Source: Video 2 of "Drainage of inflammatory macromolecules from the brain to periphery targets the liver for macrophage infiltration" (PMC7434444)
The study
The authors microinject bacterial lipopolysaccharide (LPS), an inflammatory stimulus, into the brain tectum of living zebrafish larvae at 4 days post-fertilization, then image immune cells elsewhere in the body, here in the liver region.

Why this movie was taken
It is the later timepoint, 48 h after brain-LPS injection, of a pair of liver recordings; the other was made about 10 h after injection. The larva is double transgenic: mpeg1:GFP marks macrophages (green) and fabp10a:DsRed marks liver hepatocytes (red). A fluorescent dextran is co-injected as a tracer; if it was the red version, as in the earlier recording, it may also label the pronephros in the red channel (unsure here). Left panel: merged channels. Right panel: GFP alone in greyscale. In the first frame a dashed line outlines the liver and arrows point to some macrophages. Each frame is a single confocal z-plane, 40x objective, about 1 min apart for about 1 h (clock is h:min:s). Scale bar 20 µm.

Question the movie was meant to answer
Where are macrophages relative to the liver at this timepoint, what shapes do they have, and how do they behave over an hour?

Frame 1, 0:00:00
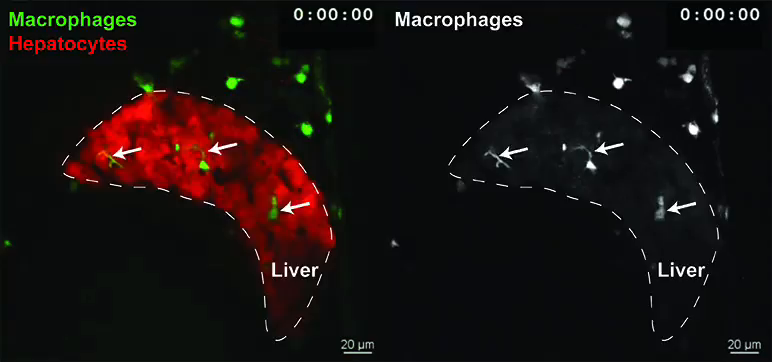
The larval liver, about 6 days post-fertilization, is a crescent of hepatocytes reported by fabp10a:DsRed, and mpeg1:GFP macrophages occupy both the organ and the tissue around it. Hepatocytes handle metabolism and secrete plasma proteins, while blood percolates between them through sinusoids; the dark gaps in the parenchyma are probably partly these vessels. In mammals, resident Kupffer cells are regarded as non-migratory and clear pathogens that arrive in the blood (PMC6904306). Unstimulated zebrafish larval livers also contain macrophages, described as constantly patrolling (PMC6904306), so their presence alone does not report a signal from the brain. Here LPS entered the brain tectum 48 h earlier. Brain-derived signals, or LPS draining into the circulation, could in principle reach the liver, and this movie alone cannot separate them.

At this stage macrophages lie within the liver's outline in this optical plane, embedded among hepatocytes. They take several forms: one is thin and branched near a tapered end, another has a compact body close to a long curved process, and a third is two-lobed. Most macrophages beyond the convex border are rounder and more compact, with one abutting the liver edge. The slender forms may be fitting into narrow spaces or probing neighbours. Whether they are settled or migrating, a single frame cannot say.

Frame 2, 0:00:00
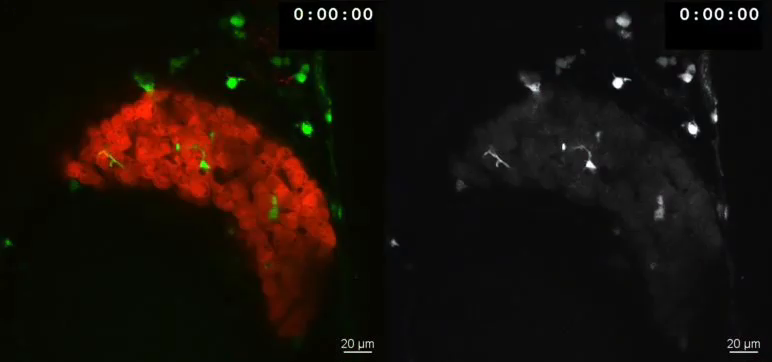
The clock has not advanced and every macrophage keeps its position and shape, so this is the same moment without the annotations and says nothing yet about motility.

The clearer view does show how the tissue is built. Hepatocytes pack as individual rounded-to-polygonal cells, with narrow dark clefts between some of them that could be sinusoids or other non-hepatocyte spaces. The branched macrophage lies among these cells as a thin, forked process with no obvious cell body in this plane, so its soma may sit above or below it. That form would suit a cell threading between hepatocytes or along a vessel, though no vessel marker confirms this.

At least one of the compact macrophages outside the liver has thin protrusions, so a rounded body there does not mean an inactive cell.

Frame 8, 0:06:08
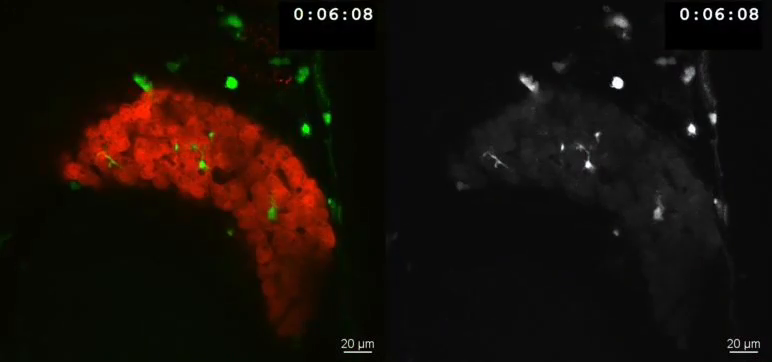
The macrophages outside the liver remodel their surfaces within minutes while their bodies barely travel. The compact cell nearest the convex border withdraws its thin protrusion within the first minute or two, then stays rounded with only brief small bulges. Its neighbour farther along pushes out a lacy, looped extension at about 4 to 5 minutes and has lost it by 6. Such quick cycles probably reflect actin-driven sampling of the surroundings, without committed migration.

The macrophages among the hepatocytes hold their positions, and the forked process keeps its basic form, suggesting anchored or confined cells. In the final minute, however, several cells change at once: the two-lobed macrophage in the descending arm loses most of its upper lobe, the forked process dims, the macrophage abutting the convex border sharpens into a bright rod, and faint spots appear beside the central cell's curved process. The hepatocyte pattern also changes abruptly in that step, so a small focal shift probably reveals or hides existing parts of these cells; new growth or retraction is unproven. No macrophage visibly crosses the liver border.

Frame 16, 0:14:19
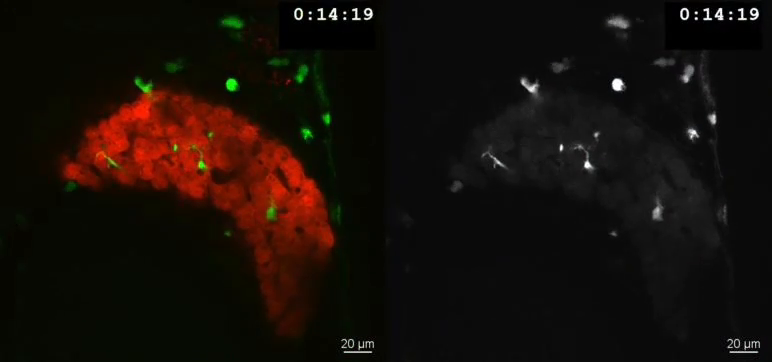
The liver's macrophages stay in place while those outside it keep reshaping, so for now the two groups differ in behaviour as well as form. Among the hepatocytes, the forked process, the central cell and the cell in the descending arm hold position for another eight minutes. The central cell's curved process stays joined to its body throughout, which supports an arborised cell; whether the separate GFP spots beside it belong to the same cell is still unproven. This suggests residence or confinement between hepatocytes, with little active patrolling on this timescale.

Outside, the bright compact macrophage briefly extends a small point at about 9 minutes and again at 12, then rounds up. Its neighbour is spiky at 7 minutes, shrinks and dims by 9 to 10, then spreads again and ends with several short projections, without travelling far. The macrophage touching the convex border holds a rod-like arm away from the liver and puts out a small second prong near its base at 11 minutes and again at 14, making a V; the hepatocyte pattern stays steady at 14, so this is probably real protrusion. None visibly enters or leaves the liver.

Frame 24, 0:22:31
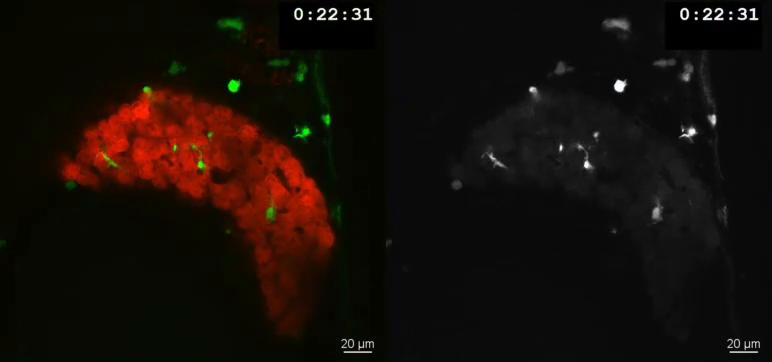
The macrophage touching the convex border pulls in its outer arm and side prong within about two minutes, and then remains a small cap on the liver surface. The hepatocyte pattern is much the same before and after, so this is more likely genuine retraction than a focal shift. Faint GFP continues from the cap toward the hepatocytes, so part of the cell may lie out of plane, but entry is not shown.

Farther out, the spiky macrophage fades to a small dim patch at 15 minutes and again at about 20, sending out fine projections in between, so much of it probably dips out of this thin plane. By 21 minutes it is back as a bright, compact form, with small dark spots that could be vacuoles or gaps between membrane folds. A minute later it throws branched projections toward the liver while its body stays near its site. This again looks like fast, probably actin-driven sampling, with no net migration.

Among the hepatocytes, macrophage bodies remain fixed. The forked process thickens slightly along its stem and its side twigs change a little, consistent with local probing by a settled or confined cell.

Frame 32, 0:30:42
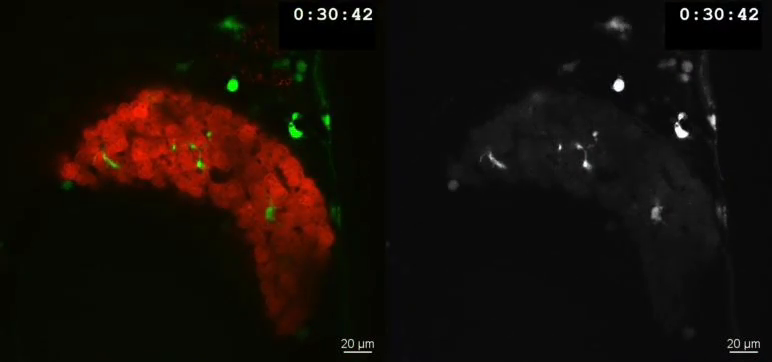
The macrophage that capped the convex border leaves this optical plane in a single step between about 25:30 and 26:40 and stays absent. The hepatocyte pattern hardly changes in that step, so movement of the cell itself, a few micrometres above or below, is likelier than a focal shift; entry remains unproven. A faint rounded cell becomes clear just beyond the tip of the descending arm at about the same time, but nothing links the two.

Outside the liver, the spiky macrophage cycles rapidly through forms: a lacy extension pointing away from the organ at 25 minutes, a narrow body a minute later, then a crescent with a curled process. It ends as a C-shaped cell around dark pockets. This could be ruffling, fluid uptake or engulfment, but no cargo is marked, and its body shifts only about 6 µm. The rounded macrophage extends a small loop at 25 minutes and soon withdraws it.

Among the hepatocytes, the central cell keeps its body and curved process, and from about 25 minutes a thin branch shows between that process and the spot on its far side. This favours one arbor reaching at least to that spot; the other separate spot still has no visible link. The forked cell's stem thickens further, and its neighbours stay put.

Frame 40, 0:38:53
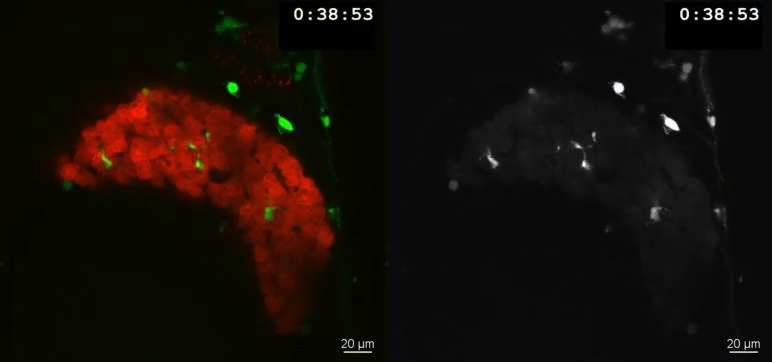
The spiky macrophage outside the liver now combines shape change with a short crawl. Its C-shape closes within a minute, erasing the dark pockets, so they were more likely gaps between membrane folds than a lasting engulfed object. It then lengthens, sends out lacy and thin processes, smooths into a spindle by about 36 minutes and branches again. Its body ends about 8 µm farther along the convex border, toward the rounded macrophage, which stays put and extends only brief projections. This modest drift does not amount to recruitment into the liver.

Among the hepatocytes, the forked cell shortens its long branch and becomes a more compact Y over about 5 minutes without leaving its site, so cells that stay put can still remodel strongly. The central cell keeps its body and its branch to one spot, but the separate spot on the other side fades steadily after about 34 minutes, by retraction or by leaving the plane. The cell in the descending arm briefly extends a fine process at about 33 minutes.

At about 33 minutes a GFP spot reappears at the liver's crest, within about 2 µm of where the border-capping macrophage disappeared. This is most simply the same cell returning to the plane, so it probably stayed at the surface just above or below; migration away or into the organ now looks less likely.

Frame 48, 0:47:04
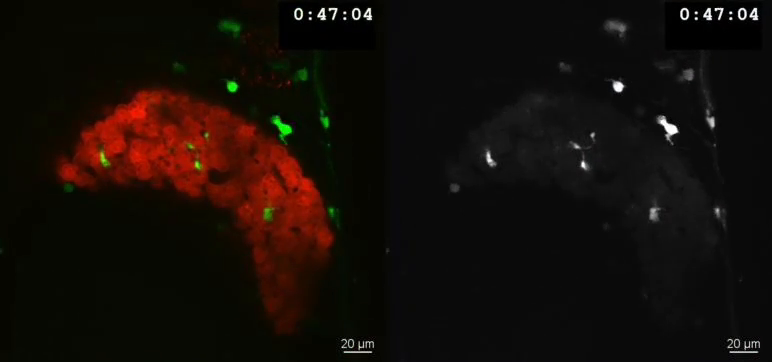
The macrophage outside the liver keeps switching between exploratory and polarised states, and makes no further net progress. Its spindle shortens by 40 minutes, becomes star-shaped by 42, rounds up a minute later and then sprouts a fringe of short projections. By 47 minutes it has stretched along the convex border, with a broad lobe toward the rounded macrophage and a thin branched end opposite, yet its body has barely moved. Probably its actin-driven protrusions compete without one front winning for long. The rounded neighbour loses one fine protrusion and extends another on its opposite side, also in place.

Among the hepatocytes, the forked cell draws in its side branch and becomes a short rod at the same site, about 14 µm long. The central cell's branch to one nearby spot is now a continuous thin curve, strengthening the single-arbor reading for that spot. The isolated spot on its other side finishes fading and is gone by 45 minutes, so whether it belonged to the same cell stays open.

The crest spot fades gradually and is lost by about 45 minutes, while the faint cell beyond the arm's tip dims abruptly at 45 but remains detectable. A thin GFP streak appears along the concave edge of the descending arm at 44 minutes and is almost gone by 47, probably a macrophage or its process passing briefly through the plane. These cells change on different schedules, so local movement in depth explains them better than one focal shift.

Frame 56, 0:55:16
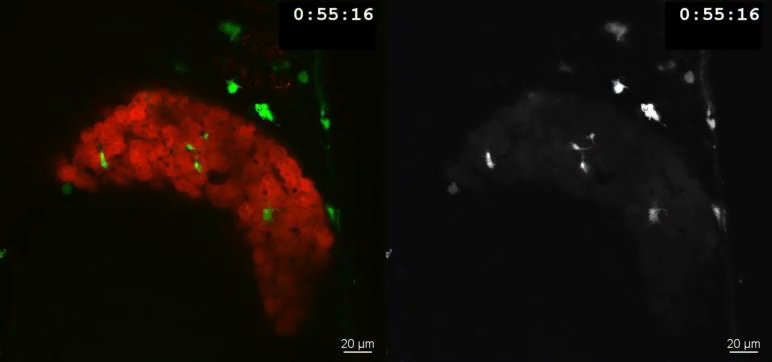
The macrophage outside the liver turns its probing into real displacement. For the first five minutes its body hardly shifts while it elongates and, by about 52 minutes, spreads a lacy extension toward the rounded macrophage. Over the next two minutes the body moves into that space, first spiky with a thin rear process, then as a compact ruffled cell, about 15 µm from where it began. This sequence fits a protrusion gaining adhesion before actomyosin pulls the rear forward. It runs along the convex border, narrowing the gap to its neighbour; no signal between them is shown, and it does not enter the liver. The rounded macrophage stays put, smoothing by 52 minutes, then sprouting short spikes.

Among the hepatocytes, the central cell keeps its linked arbor, the formerly forked cell straightens slightly in place, and the cell in the descending arm extends fine processes without moving its body. The contrast is thus between one crawling cell outside and local remodelling inside, perhaps from confinement or tissue residence; the rounded outside cell shows that not every outside macrophage travels.

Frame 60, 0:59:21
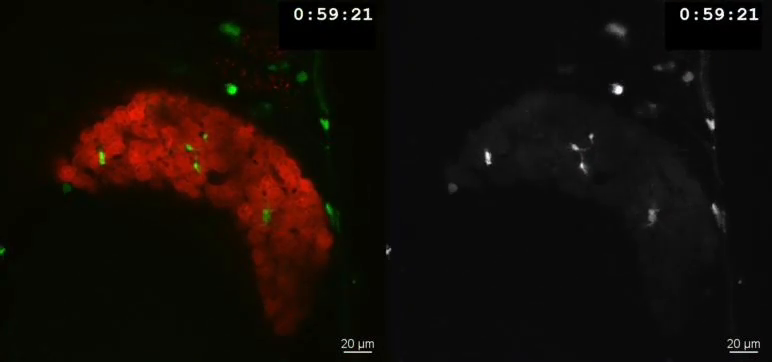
The mobile macrophage outside the liver keeps remodelling and then leaves the optical plane, so its surroundings evidently allow movement in depth as well as along the border. From its ruffled form it first bends, with a pointed front reaching along the convex border and a thin process behind. It stretches into a lacy strip by 57 minutes and shrinks to a small star a minute later; by 59 minutes only a faint haze remains near the same spot. The hepatocytes and the rounded neighbour look nearly unchanged, so the cell probably moved above or below the plane, though a slight focal shift may add to its loss. Entry into the liver is not shown.

The rounded macrophage extends one fine process at 57 minutes, then withdraws it without travelling, so sustained crawling belongs mainly to one outside cell.

Among the hepatocytes, the central arbor persists and its neighbours adjust only slightly, so they end the hour near their starting sites, consistent with residence or confinement.

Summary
The larval liver, a plate of fabp10a:DsRed hepatocytes with narrow clefts that may include sinusoids, holds mpeg1:GFP macrophages 48 h after brain LPS, and others lie around it. Macrophages generally sample their surroundings with actin-driven protrusions and travel when one front adheres and the rear follows.

Inside the liver, macrophages stayed within a few micrometres of their sites for the hour. The central cell kept its body and curved process, with a thin branch to one nearby GFP spot visible from about 25 min; a second, unlinked spot faded between about 34 and 45 min. Its forked neighbour, about 22 µm long at first, shortened to a Y after 31 min and a rod of about 14 µm by 47 min.

Outside, one macrophage cycled through lacy, C-shaped, spindle and rounded forms, drifted about 8 µm from 31–39 min, then crawled about 15 µm along the convex border before 55 min and left the plane by 59 min. Its rounded neighbour probed in place. A cell capping the border retracted after 14 min, disappeared between 25 and 27 min, and a spot returned at the same place from 33 to about 44 min, so it probably stayed at the surface and moved in depth.

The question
The movie answers this partly. Macrophages lie within the liver outline, among hepatocytes, as well as touching and surrounding the organ (0:00, 6:08). Those inside are mainly slender, branched or lobed, though one becomes compact (30:42, 47:04). Those outside range from round to spiky and lacy. Inside cells remodel locally without leaving their sites (0:00 against 59:21). Outside cells vary, with one clearly crawling and others nearly stationary. No cell is seen crossing the border. In a single thin plane, cells and processes come and go in depth, so disappearance is not departure. A rounded, nearly stationary macrophage with fine spikes also occurs near the liver of a normal larva (the paper's Video 9), so that form by itself is not a sign of brain LPS. When the inside cells arrived, and whether brain LPS brought them, needs earlier timepoints, vehicle-injected controls and z-stacks.

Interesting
1. The forked macrophage inside the liver becomes a compact rod (30:42–47:04) without travelling. It may be switching from sampling to another state, or preparing to move. In larval livers after a short high-fat diet, macrophages became rounder and more stationary, with signs of activation (PMC6904306), but no activation marker is present here. Its GFP in this plane rises as it shortens, which fits branches drawn into the body or a body entering the plane. I am confident of the shape change but not its meaning. Z-stacks with an F-actin or tnfa reporter and longer imaging would test it.

2. The crawling macrophage moves along the convex border without entering. The liver's covering or nearby matrix may guide it, or chance may explain it. Confidence is low with one cell. Three-dimensional tracking of many cells, with matrix labelled, would show whether movement follows the surface.

3. Beyond the convex border, puncta in the DsRed/dextran channel are present from the start to 59:21 near macrophages. In the 10 h recording (the paper's Video 1) similar puncta outline tubular loops in the same position, and pronephric tubules are known to take up dextran from the blood (PMC9235069), so tracer in the pronephros is the likely reading here. That would mean dextran reached the circulation; it would not show that LPS did. Identity is still uncertain, since autofluorescence is possible and no loops are clear here. Dextran-free controls, a pronephros reporter and labelled LPS would test this.

